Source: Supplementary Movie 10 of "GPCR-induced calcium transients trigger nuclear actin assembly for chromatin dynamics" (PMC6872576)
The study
The authors apply ligands of G-protein-coupled receptors, or drugs that raise intracellular calcium, to living cultured mouse NIH3T3 fibroblasts, film actin in the nucleus and cytoplasm, and test the role of the formin INF2, a regulator of actin.

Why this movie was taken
It shows the CRISPR control cells (INF2 not deleted), for comparison with INF2 knockout cells. 20 µM LPA, a receptor ligand abundant in serum, is added at time zero. All cells stably express nAC-GFP (gray), an anti-actin nanobody with a nuclear localization sequence, which reports nuclear actin. They were also transfected with AC-mCherry-NES (red), an actin probe with a nuclear export signal, which reports cytoplasmic actin; not every cell has it. Cells positive for both were the ones counted. Left panel: gray channel alone; right panel: gray and red merged. Confocal imaging; the printed clock (min:s) runs from 00:00 to 03:05 over 38 frames, about 5 s apart. The scale bar is probably 20 µm, as in the companion movies.

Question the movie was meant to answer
Does the distribution of actin in the nucleus or cytoplasm change after LPA is added to control cells, and if so when, where and for how long?

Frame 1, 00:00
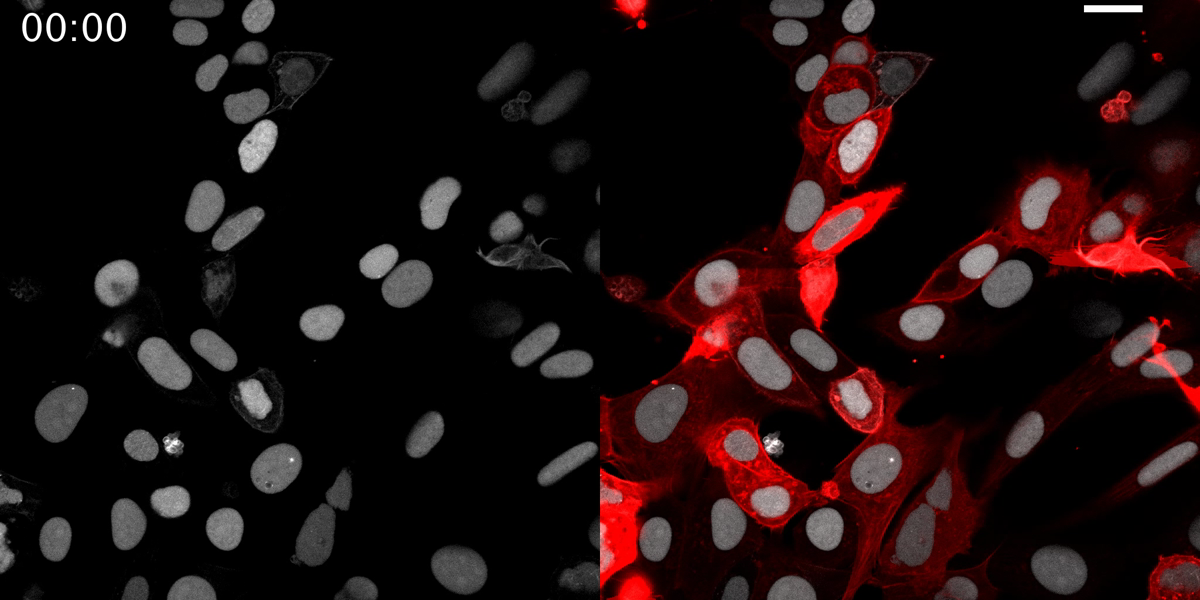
These NIH3T3 fibroblasts keep actin in two compartments separated by the nuclear envelope. In the cytoplasm, filaments form the cortex, stress fibres and protrusions, while actin monomers shuttle through nuclear pores and can also polymerise inside the nucleus. From other work, LPA receptors act through Gq and phospholipase C to release calcium from the ER, and through G12/13 to activate RhoA. Calcium can activate INF2, a formin that in many cells sits on the ER, which is continuous with the outer nuclear membrane. These control cells retain INF2, so the experiment asks whether LPA triggers a rapid, perhaps transient, actin response in or around the nucleus.

At LPA addition the cells still look unstimulated. Within most nuclei nAC-GFP is nearly even, with no filament network and no enriched rim, which suggests that most of the nuclear actin it detects is not in large assemblies; a few nuclei hold a bright spot of unknown nature. AC-mCherry-NES, in the cells that carry it, marks cell edges, some fibres and diffuse cytoplasm, with no consistent ring hugging the nucleus. A few cells also show nAC-GFP outside the nucleus, probably from high expression or poor health, and the intensely labelled spiky cell near the right makes a poor baseline.

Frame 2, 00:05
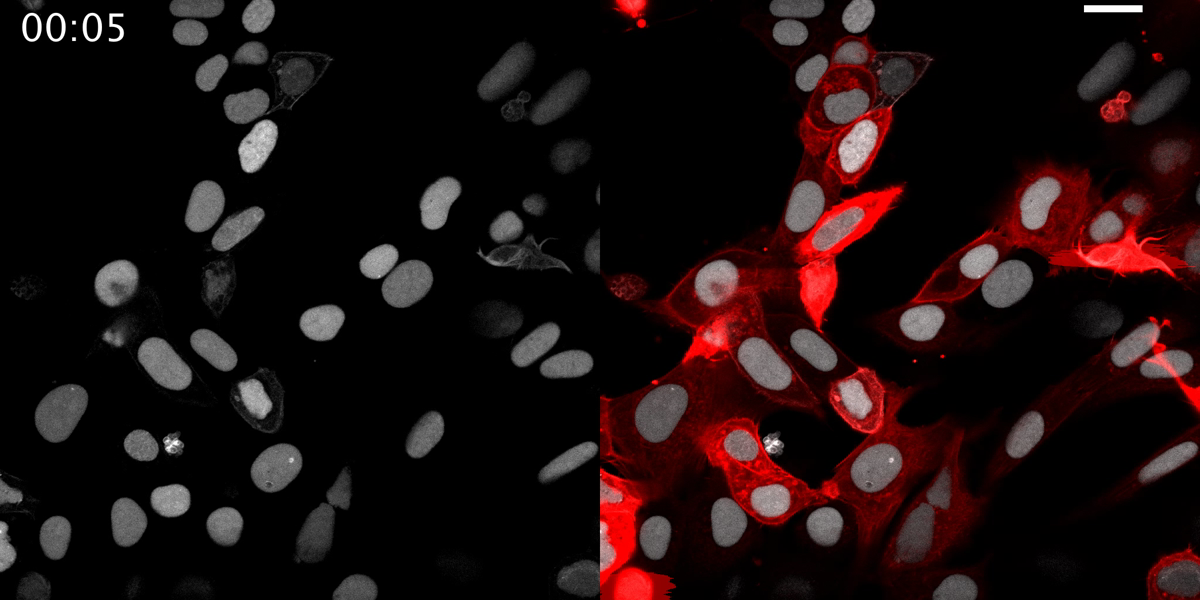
Five seconds after LPA, the fibroblasts show no clear actin response in either compartment. nAC-GFP remains nearly even across most nuclei, without new filaments or a bright nuclear rim. AC-mCherry-NES still marks the same cell edges, fibres and cytoplasmic puncta, and has not gathered around the nuclei. Nuclear outlines and cell borders also hold their shape, so there is no sign yet of contraction.

The nuclei that fade or vanish in the lowest part of the field, together with the dimmer or more ring-like nuclear spots, are better explained by a focus shift than by actin leaving or disassembling.

This quiet interval does not rule out early signalling. Receptor binding, phospholipase C activity and calcium release must come before any calcium-triggered actin assembly, and LPA may still be mixing into the medium. Neither probe reports calcium, so whether it has begun to rise is unknown.

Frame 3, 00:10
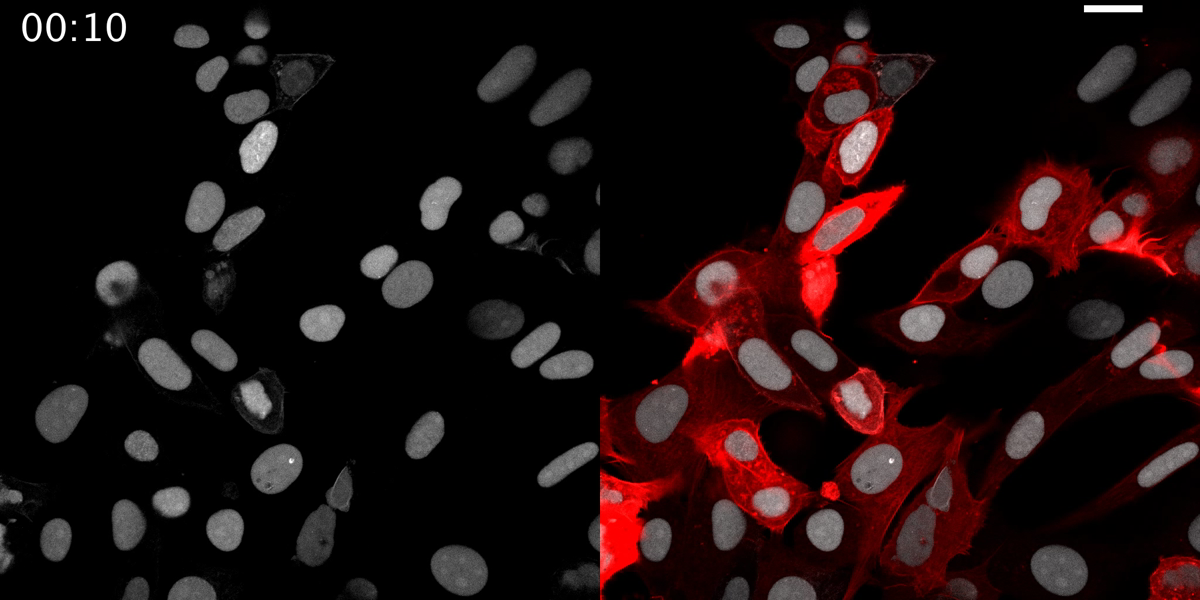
Ten seconds after LPA, the fibroblasts still show no actin response that can be credited to the ligand. In cells carrying both probes, nAC-GFP fills the nuclei almost evenly, without a brighter rim or filament network, and AC-mCherry-NES has not gathered around the nuclear envelope.

The broad cell with the bean-shaped nucleus now displays more fibres, fine edge spikes and a fringed lamella toward its spiky neighbour. It probably had these already: the focal plane seems to have dropped toward the substrate, because rounded debris and the upper part of the spiky cell vanish together while new nuclei appear along the bottom of the field. Adherent fibroblasts keep stress fibres and spread edges at that level. The small bright spots now seen in a few nuclei could likewise come from the new optical section.

If calcium is already rising, it has not yet produced visible actin assembly at the nucleus. Rapid LPA-driven protrusion cannot be fully excluded.

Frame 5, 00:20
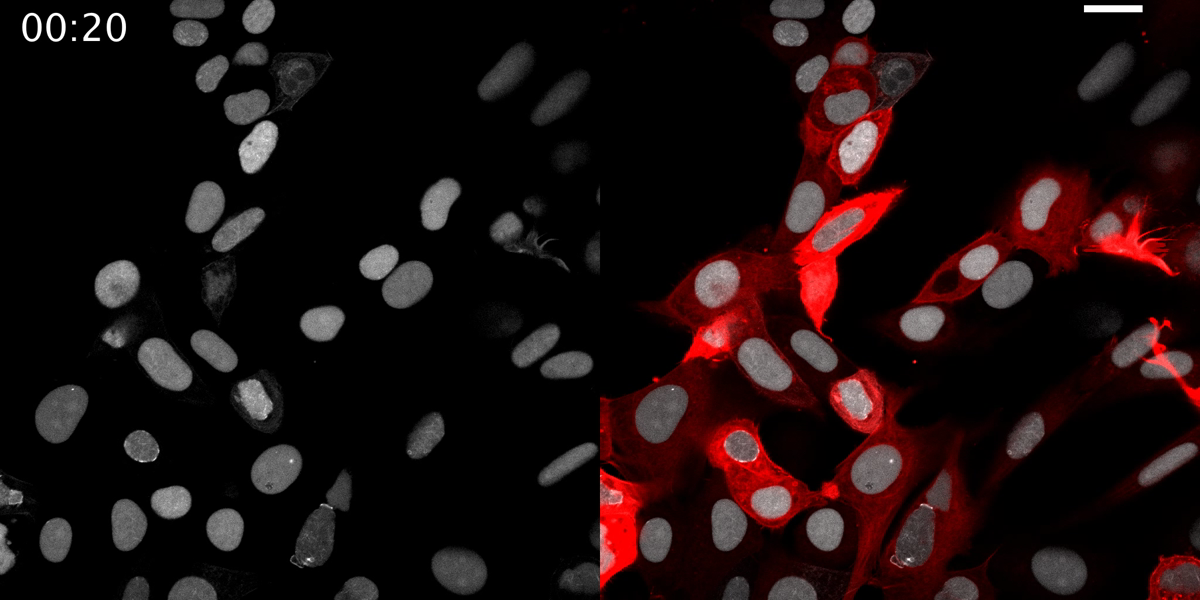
The first actin responses to LPA now appear, in both compartments. In the smaller nucleus of the closely apposed, strongly AC-mCherry-NES-positive pair, nAC-GFP turned mottled by 00:15 and formed a bright, broken rim by 00:20 as the interior darkened. Its low neighbour, with a dim elongated nucleus, gained bright patches at both ends by 00:15, then fine strands inside. Nuclei near the top become streaked, and the irregular nucleus of a rounded cell gains a brighter edge. Many others stay nearly even, so cells respond at different times or not at all.

In the cytoplasm, AC-mCherry-NES begins to shift inward. In the elongated mid-field cell, whose small nucleus touches a larger neighbour, the cortex-to-interior ratio falls from about 1.18 to 1.06, and puncta in the bright pair blend into a finer mesh. A focus shift at 00:20 adds some blur, but these changes began at 00:15, before it. They resemble the calcium-mediated actin reset known from other cells, in which INF2 builds filaments on the ER while the cortex disassembles [PMC5140269]. Neither calcium nor INF2 activity is reported here.

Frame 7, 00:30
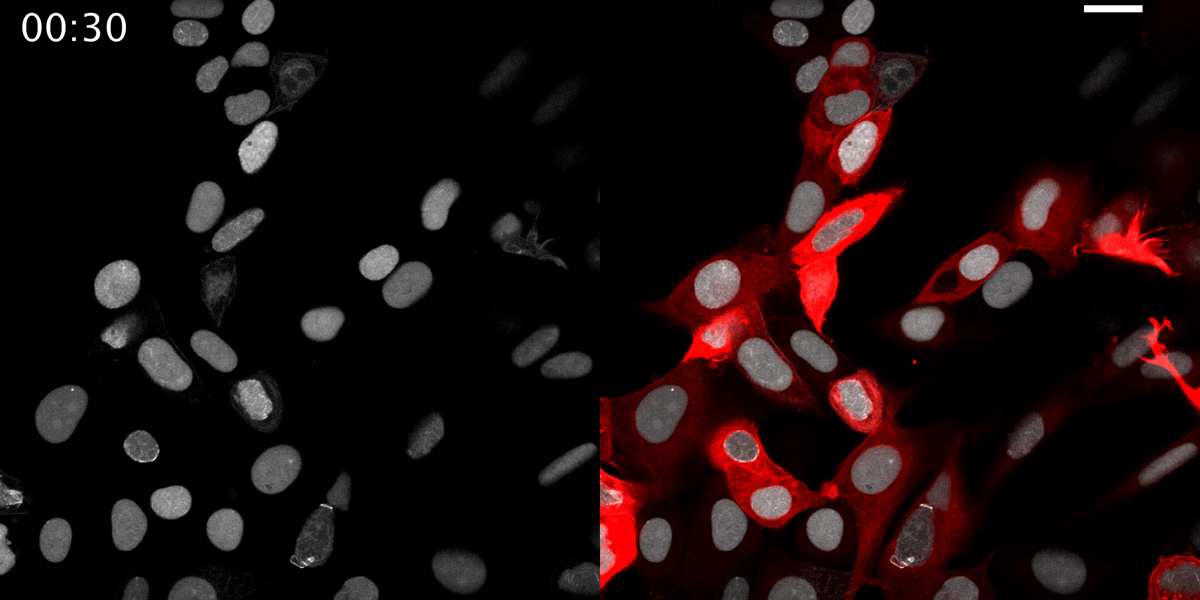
The nuclear actin response is building and spreading to more cells. The small nucleus of the bright AC-mCherry-NES pair strengthens its nAC-GFP rim while its interior falls to about 80% of its starting signal, as expected if free probe and actin are gathering on filaments. The dim elongated nucleus keeps its polar bar and the patches at its other end, and a meshwork of fine strands now crosses its interior. Nuclei near the top are streaked, the round nucleus in the left-hand cluster is speckled, the oval nucleus just beyond it shows short strands, and the very bright spindle-shaped cell has a coarser nucleus. These are probably filaments made by an activated formin such as INF2. Right-hand nuclei fade together as focus drifts, so their loss of signal is not a response.

The cytoplasm continues to reorganise: in the elongated mid-field cell the cortex is no longer brighter than the interior, and in the rounded cell AC-mCherry-NES fills a broad zone around the nucleus. The actin is spread through the cytoplasm rather than drawn into one thin ring. Cells remain heterogeneous, perhaps because calcium signals or INF2 levels differ.

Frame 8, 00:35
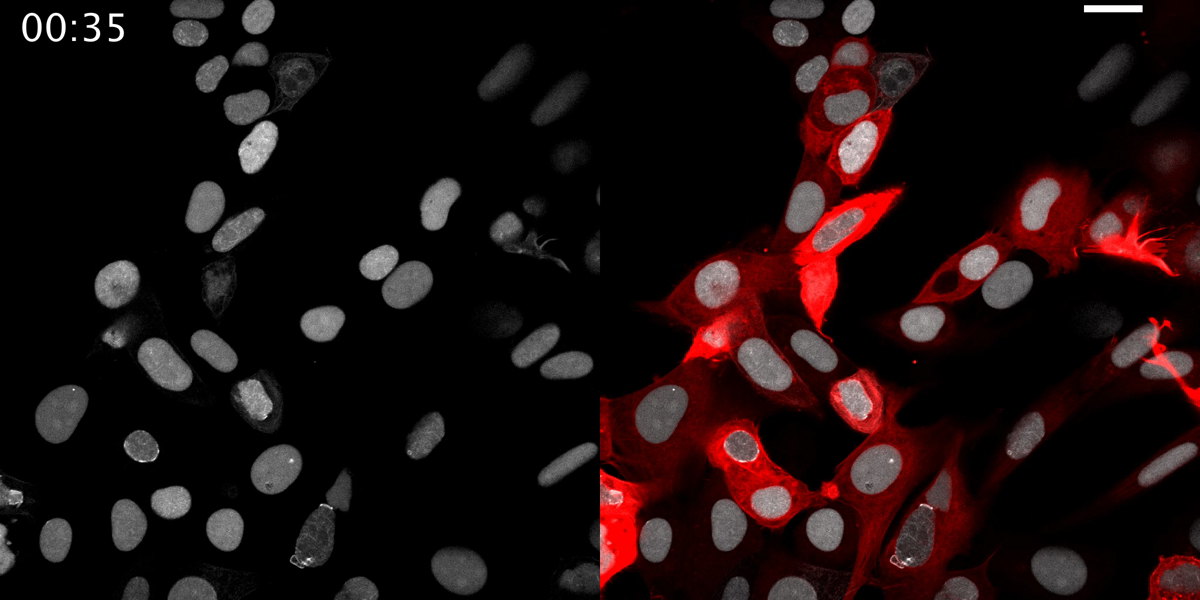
Actin in both compartments holds near its reorganised state, with little change over these 5 s. The small nucleus of the bright AC-mCherry-NES pair keeps its nAC-GFP rim around a depleted interior, and the dim elongated nucleus keeps its polar bar, its internal strands and, at the other end, a bright knot with a small loop beyond it. These structures have outlasted focus shifts in both directions, so they are probably actin assemblies rather than an effect of the optical section. Streaks also persist in nuclei near the top.

The elongated nucleus of the weakly AC-mCherry-NES-positive cell at right has bright grains and a tiny ring at one end and faint lines inside, making it another responder.

Some fine edge detail returns in the broad cell as right-hand nuclei brighten together, which fits refocusing nearer the substrate. Even so, the elongated mid-field cell still has no brighter cortex, and the pair's cytoplasm remains a fine mesh, so the cytoplasmic change is not explained by focus. A formin active on ER throughout the cell could produce such a pattern.

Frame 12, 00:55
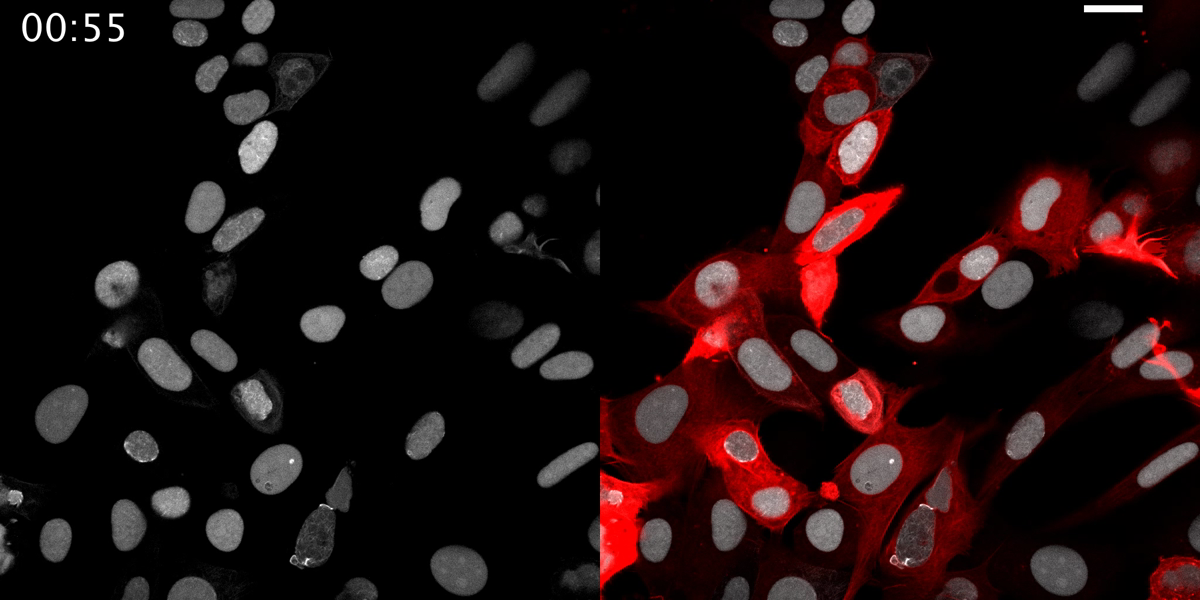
Actin assembly is being sustained in both compartments. The small nucleus of the bright AC-mCherry-NES pair has kept an nAC-GFP rim for about 35 s, though by 00:55 the rim looks patchier and the interior a little brighter, which could be early disassembly. In the dim elongated nucleus the polar bar, the terminal loop and a dense mesh of interior strands are all strong, while the signal between the strands has fallen by about a fifth since LPA. Probe and actin are therefore probably being drawn from the soluble pool onto filaments. Nuclei near the top stay streaked.

The responder at right has lost some grains but keeps its tiny ring at one pole. The paired nucleus that had stayed nearly even, and the small mid-field nucleus, now look coarser, perhaps as later, weaker responses. The strands in the oval nucleus near the left-hand cluster are already fading, so durations differ between cells.

AC-mCherry-NES remains spread through the cytoplasm, with little cortical excess in the elongated mid-field cell. It forms a diffuse mesh rather than a thin shared ring, although refocusing sharpens some edges.

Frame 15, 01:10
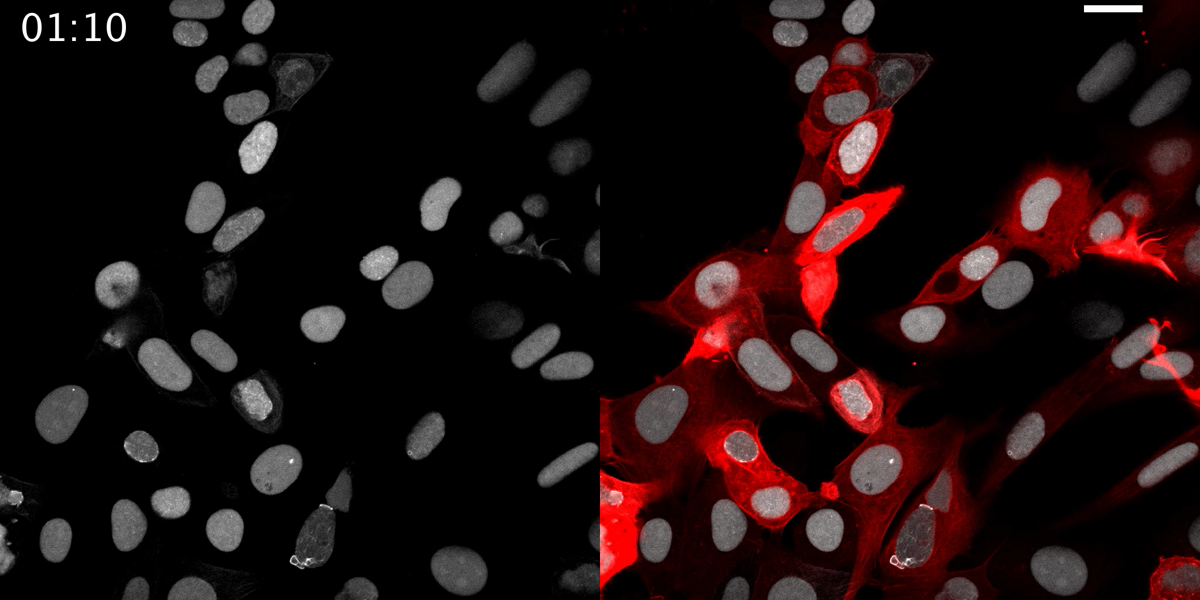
The nuclear actin response looks to be past its peak in some cells and maintained in others. In the small nucleus of the bright AC-mCherry-NES pair, the nAC-GFP rim is thinner and less beaded by 01:10. Filament loss there is probably beginning to exceed assembly, perhaps as calcium falls and the formin switches off, though calcium is not measured here. The streaked nuclei near the top are also slightly past their strongest. The dim elongated nucleus still keeps its polar bar near maximum and many interior strands, and the terminal loop has brightened further, so assembly continues there.

The responder at right has become smoother but retains its tiny ring at one pole. The small mid-field nucleus beside its larger neighbour stays speckled throughout, without a continuous rim.

The cytoplasm is starting to reverse as well: in the elongated mid-field cell the cortex-to-interior ratio has risen from about 1.00 to 1.03, and the outer edges of the bright pair are regaining contrast. Most AC-mCherry-NES is still spread through the cell interior. That both compartments begin to turn at about the same time fits one shared, fading upstream signal.

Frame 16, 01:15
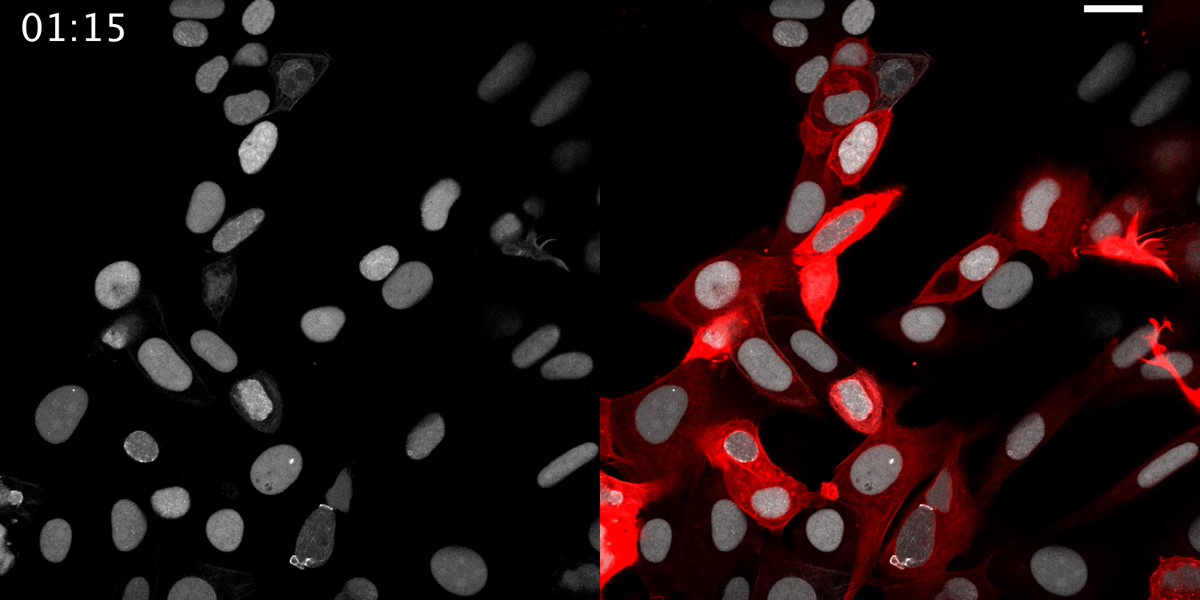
The nuclear actin response holds steady over these 5 s, with no cell clearly joining or ending it. The small nucleus of the bright AC-mCherry-NES pair keeps its thin, patchy nAC-GFP rim, and the dim elongated nucleus keeps its polar bar, its interior strands and the loops at its other end. Because these remain while the optical section moves, they are probably actin assemblies with some depth. Their persistence suggests slow net loss or continued renewal, so any decline in the thinner rim is gradual. The small mid-field nucleus remains speckled without a continuous rim.

The broad cell loses its fringed edge and fine fibres from view, but this is not retraction: nuclei at right fade together while raised parts of the spiky cells brighten, as expected if focus rises away from the substrate. The cortex-to-interior ratio of the elongated mid-field cell hardly responds to this shift, staying near 1.03, so AC-mCherry-NES is still more evenly spread there than before LPA and its cortex has only begun to recover.

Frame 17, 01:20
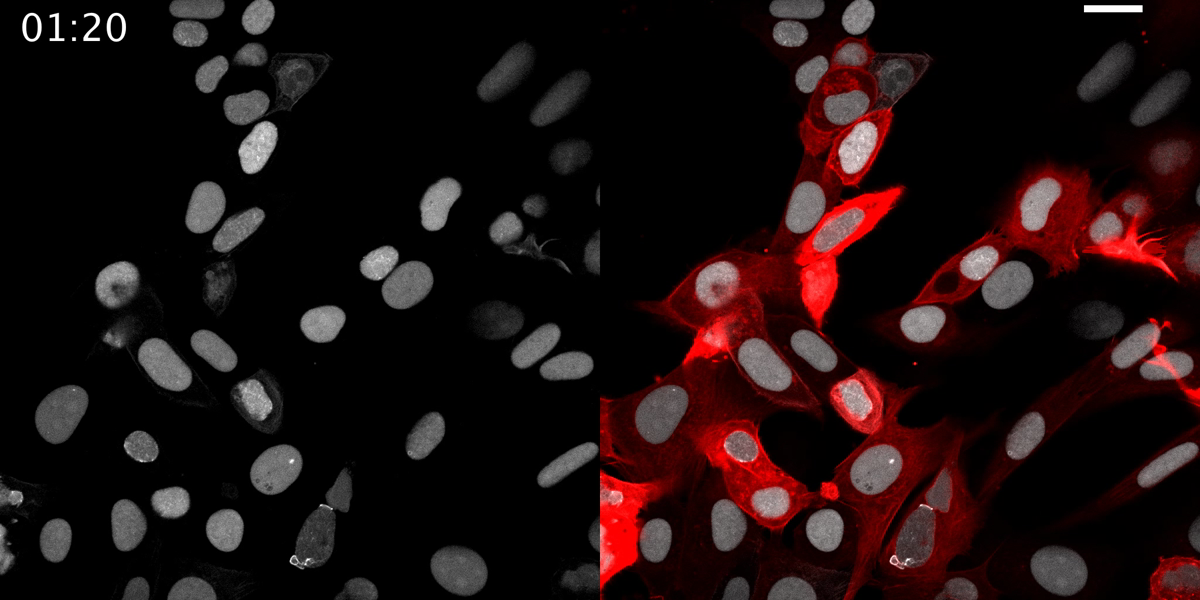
The nuclear actin assemblies persist. The small nucleus of the bright AC-mCherry-NES pair keeps its broken nAC-GFP rim, slightly weaker than 5 s earlier, and the dim elongated nucleus keeps its polar bar and the loops at its other end. Its interior strands are becoming sparser. Loss therefore appears to exceed assembly a little in the thinner structures, while the bar and loops are better maintained.

The small mid-field nucleus beside its larger neighbour still holds bright grains and short streaks, mostly toward the side facing that neighbour. They sharpen as focus returns toward the substrate, but they were present before it, so they are not fresh polymerisation. They are probably small actin assemblies.

The broad cell's fringed edge and fine fibres also return while dim nuclei at right brighten, supporting the earlier view that the cell had not retracted. AC-mCherry-NES is still spread through the interior of the elongated mid-field cell, with a cortex-to-interior ratio near 1.04, so the cytoplasmic actin has recovered only slightly.

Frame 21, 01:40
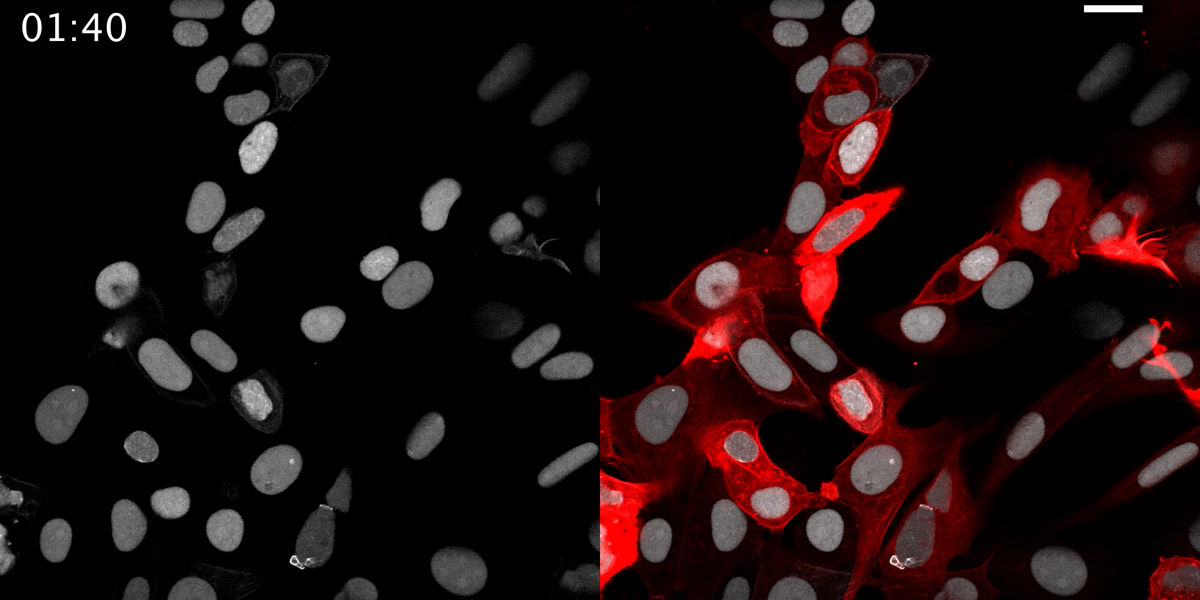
The actin response is subsiding in both compartments, though unevenly between cells. The small nucleus of the bright AC-mCherry-NES pair has lost much of its nAC-GFP rim, now mainly a short arc along its lower edge, as its interior brightens. The streaks in nuclei near the top have nearly gone. Disassembly overtaking polymerisation would fit, perhaps as calcium falls and the formin is inactivated. Right-hand nuclei dim together by 01:40, so focus may exaggerate some loss, but the decline was already under way. The small mid-field nucleus still keeps grains.

The dim elongated nucleus shows opposite trends at its two ends: the polar bar has lost about a fifth of its brightness and the interior strands are thin, while the terminal loop is still brightening. The bar lies where this nucleus meets a dim wedge-shaped body, perhaps another lobe of it, and the loop sits at the outer tip, so the two may not share one compartment or one turnover rate.

The cytoplasm recovers in parallel. In the elongated mid-field cell the cortex-to-interior ratio has climbed to about 1.11, and puncta and edges sharpen again in the bright pair, as actin returns to the cortex.

